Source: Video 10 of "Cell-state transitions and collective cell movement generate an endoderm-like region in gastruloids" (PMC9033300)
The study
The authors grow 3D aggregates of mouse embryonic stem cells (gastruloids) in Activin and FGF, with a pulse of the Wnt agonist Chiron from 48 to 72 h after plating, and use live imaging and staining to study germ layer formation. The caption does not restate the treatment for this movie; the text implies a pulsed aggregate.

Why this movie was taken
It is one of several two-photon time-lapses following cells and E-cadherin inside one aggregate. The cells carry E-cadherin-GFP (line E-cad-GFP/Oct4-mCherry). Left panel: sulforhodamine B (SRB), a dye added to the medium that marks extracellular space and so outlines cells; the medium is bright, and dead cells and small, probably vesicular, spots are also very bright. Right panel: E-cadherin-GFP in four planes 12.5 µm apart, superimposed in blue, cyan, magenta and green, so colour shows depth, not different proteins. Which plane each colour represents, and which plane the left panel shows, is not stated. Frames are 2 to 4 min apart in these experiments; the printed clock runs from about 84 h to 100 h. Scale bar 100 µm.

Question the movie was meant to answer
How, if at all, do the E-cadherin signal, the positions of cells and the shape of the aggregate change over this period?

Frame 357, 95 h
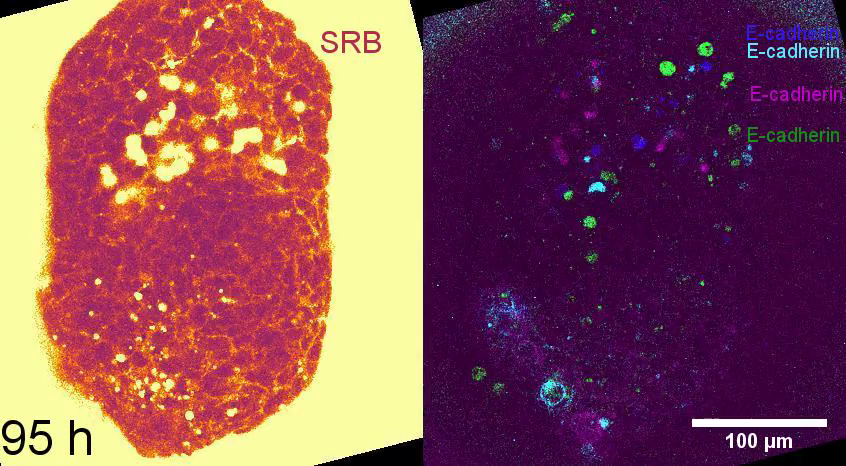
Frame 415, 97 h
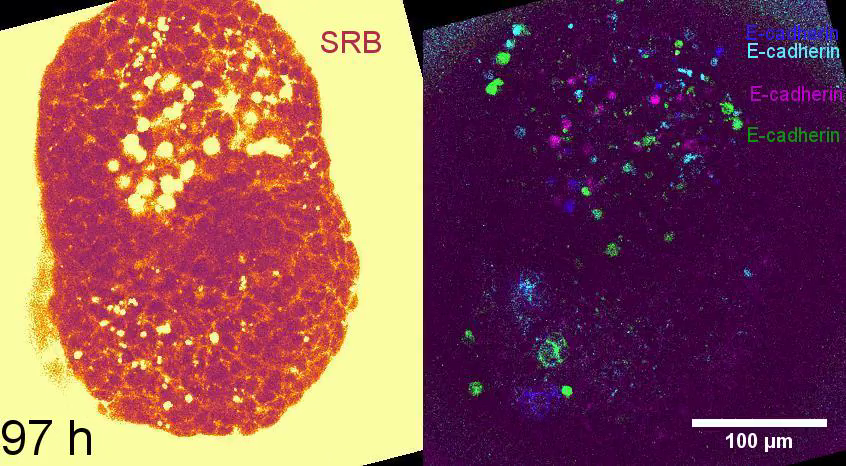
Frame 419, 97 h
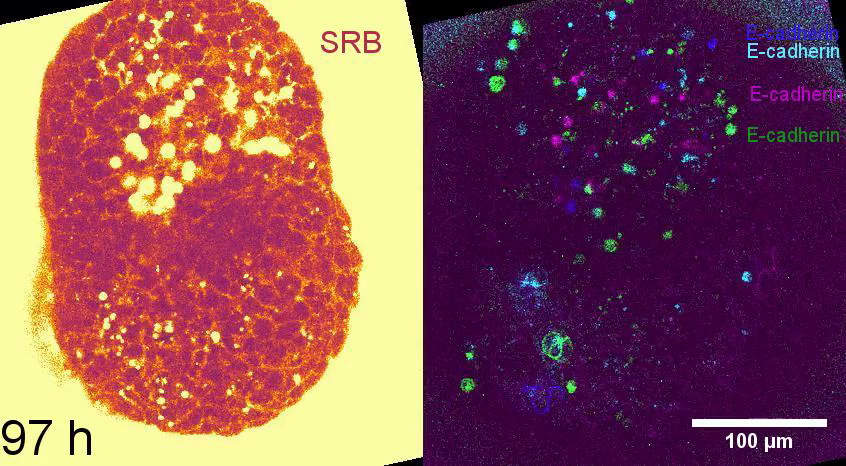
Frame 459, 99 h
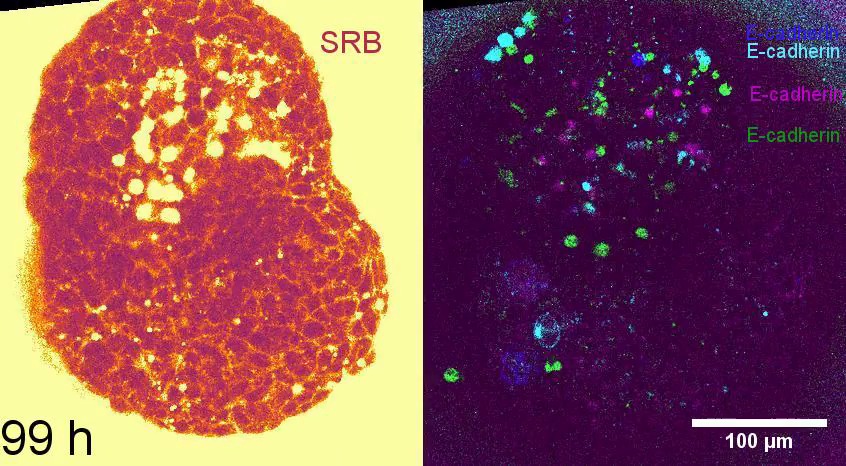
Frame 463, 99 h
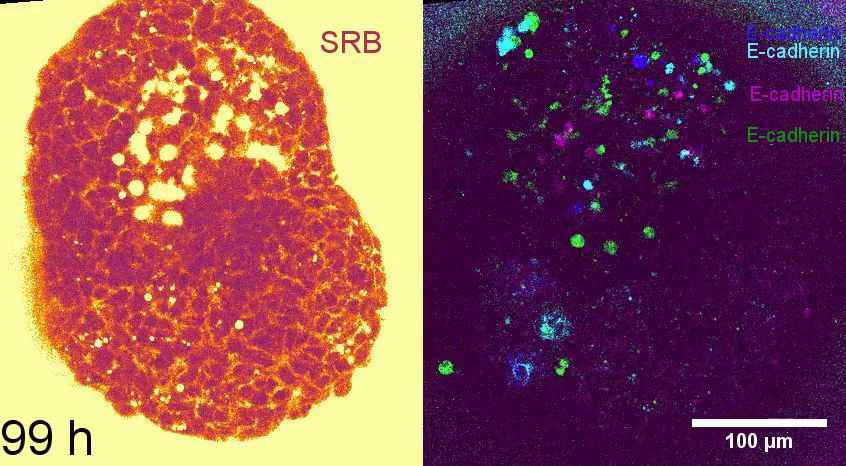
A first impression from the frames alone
The late bulge forms on the flank where looser, dye-outlined tissue had already spread. Seen: SRB seams extend along this flank beside the compact core by 95 h, then become dense across it as it swells at 97-100 h. The bulge therefore appears where packing had loosened, not from the tight dome, and it contains almost no E-cadherin. Inference: the second lobe may be a low-E-cadherin population (perhaps mesoderm) that expands or flows out, rather than the cohesive core rounding up. A surface layer of looser cells partly enveloping a cohesive core, then separating, is another possibility.

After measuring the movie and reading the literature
Late side bulge: inner tissue may push out
In one mouse stem-cell aggregate a side lobe with almost no E-cadherin swells out late, inner tissue moves towards it, and the edge was not clearly looser than other parts beforehand, but no individual landmark was followed from the inside into the lobe.

What cannot be settled comes first: one aggregate, essentially one dye plane, and no cell followed from the inside into the lobe. Of 25 bright spots that began deeper than 20 µm in the core and flank, none was followed to within 20 µm of the surface, and none of 5 spots ending in the lobe had begun in the core.

The bulge itself is real. From about 96 to 100 h the edge advances about 56 µm, a waist deepens, and the lower part grows 23% in section. The lobe is nearly free of E-cadherin-GFP, with surviving clusters on the other side, but so is the middle of the core. Dye seams are dense across the lobe at 97-100 h.

The first reader said packing had loosened there beforehand. At 93-95 h the flank was brighter than the left flank and core, but not brighter than the tip or lower left, which did not bulge. It became brightest at about 96-97 h, with the outline already moving. It had also been bright at 90-92 h, so prior loosening is not excluded; it is simply not specific.

Motion gives partial support to an inner source. All 9 spot tracks that start in the core move towards the bulging side, 8 of 9 ending nearer the surface, while the dead-cell zone is balanced (29 right, 29 left of 75). Against this, flank tracks are mixed (14 of 25 right, 11 of 25 getting deeper), and the left half also drifts right (28 of 46), so part is common drift. Flow backtracking puts lobe tissue a median 39 µm deep at 95 h, but this crosses a likely focus step. Restarted after it, 58% comes from deeper than 20 µm, falling to 36% and 16% if the flow is slowed to three quarters or half. Rim plus core, or roll of the aggregate, remain possible.

One of five other movies, Video 14, forms a similar side lobe; its bulging side is darker in dye and lower in T-Bra-GFP through 97 h. That speaks against loosening first and a T-Bra-high lobe, in one aggregate. The other four do not test the point.

The source paper reports the parent process: core flow to a pole, return at the rim, protrusion. Figures 1-4 and two supplements show no such side lobe. The other nearest paper opened links snowman-like shapes to cell-type separation. My reading, an off-axis variant of that known flow, is about 0.4. Whole-volume nuclear tracking from 90 h with staining at 100 h would decide.

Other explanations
1. Already looser flank layer supplies most of the lobe (first reader): about 0.25. For: early seam-rich right flank at 90-92 h, seam-rich lobe; shallow source at reduced flow speeds; no spot seen crossing from depth. Against: tip and lower left equally seam-rich without bulging; 9 of 9 core tracks move towards the lobe; the Video 14 lobe side is SRB-dark. A rim-plus-core mixture fits the reduced-speed results and lies between this and the best explanation.
2. Rotation, roll or refocus brings existing tissue into the plane: about 0.25. For: focus step at 387/389, clusters shift from bottom to left, common rightward drift of the left half, sectional area +23%, many points leaving the mask on backtracking. Against: outline advances over about 5 h with in-plane core motion. Whole-volume data needed.
3. Local growth or swelling as sole cause: about 0.1. Traced patch area stays 9,000-10,800 px, but through-plane flow and divisions are unmeasured.
4. Mesoderm identity: cannot tell; no marker in this movie. Low T-Bra on the bulging side of Video 14 (one aggregate) speaks against a T-Bra-high lobe, not against later mesoderm.
5. Dye accumulation explains the general seam brightening, not the right-left difference or the shape.

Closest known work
PMC9033300 (opened; source, nearest): same core-to-pole flow with peripheral return and pole protrusion. Left as new: one lateral, E-cadherin-low lobe at 96-100 h away from the clusters, and its seam timing.
PMC10866519 (opened, passages): convergent extension with differential adhesion fits gastruloid shapes; ROCK inhibition gives snowman-like shapes, which it likens to this endoderm protocol. Same: two-compartment shape. Differs: drug condition, no seam timing or lobe origin in the passages read. It cites Gsell et al. on Marangoni-like flows, not opened.
PMC12621816 (abstract opening only): model of core and peripheral populations with surface tension.
PMC5702072, PMC4302915 (abstract openings only): gastruloid polarisation and elongation.

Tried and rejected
Hard splice at 345-357: rejected, gradual rotation. Video 13 as E-cadherin test: shows T-Bra. High-pass SRB variance as looseness: noisy, affected by vesicles. First spot tracker failed with a code error, rerun in checks. Forward-backward flow error (0.64 px) tests only arithmetic, so imposed shifts were used. My earlier claim that most lobe tissue comes from the core was narrowed and its probability cut from 0.6 to 0.4 after the track counts and the post-focus-step backtrack. Not run: whole-volume tracking, division counts, roll test in depth (data not in the movie or planes unlabelled).

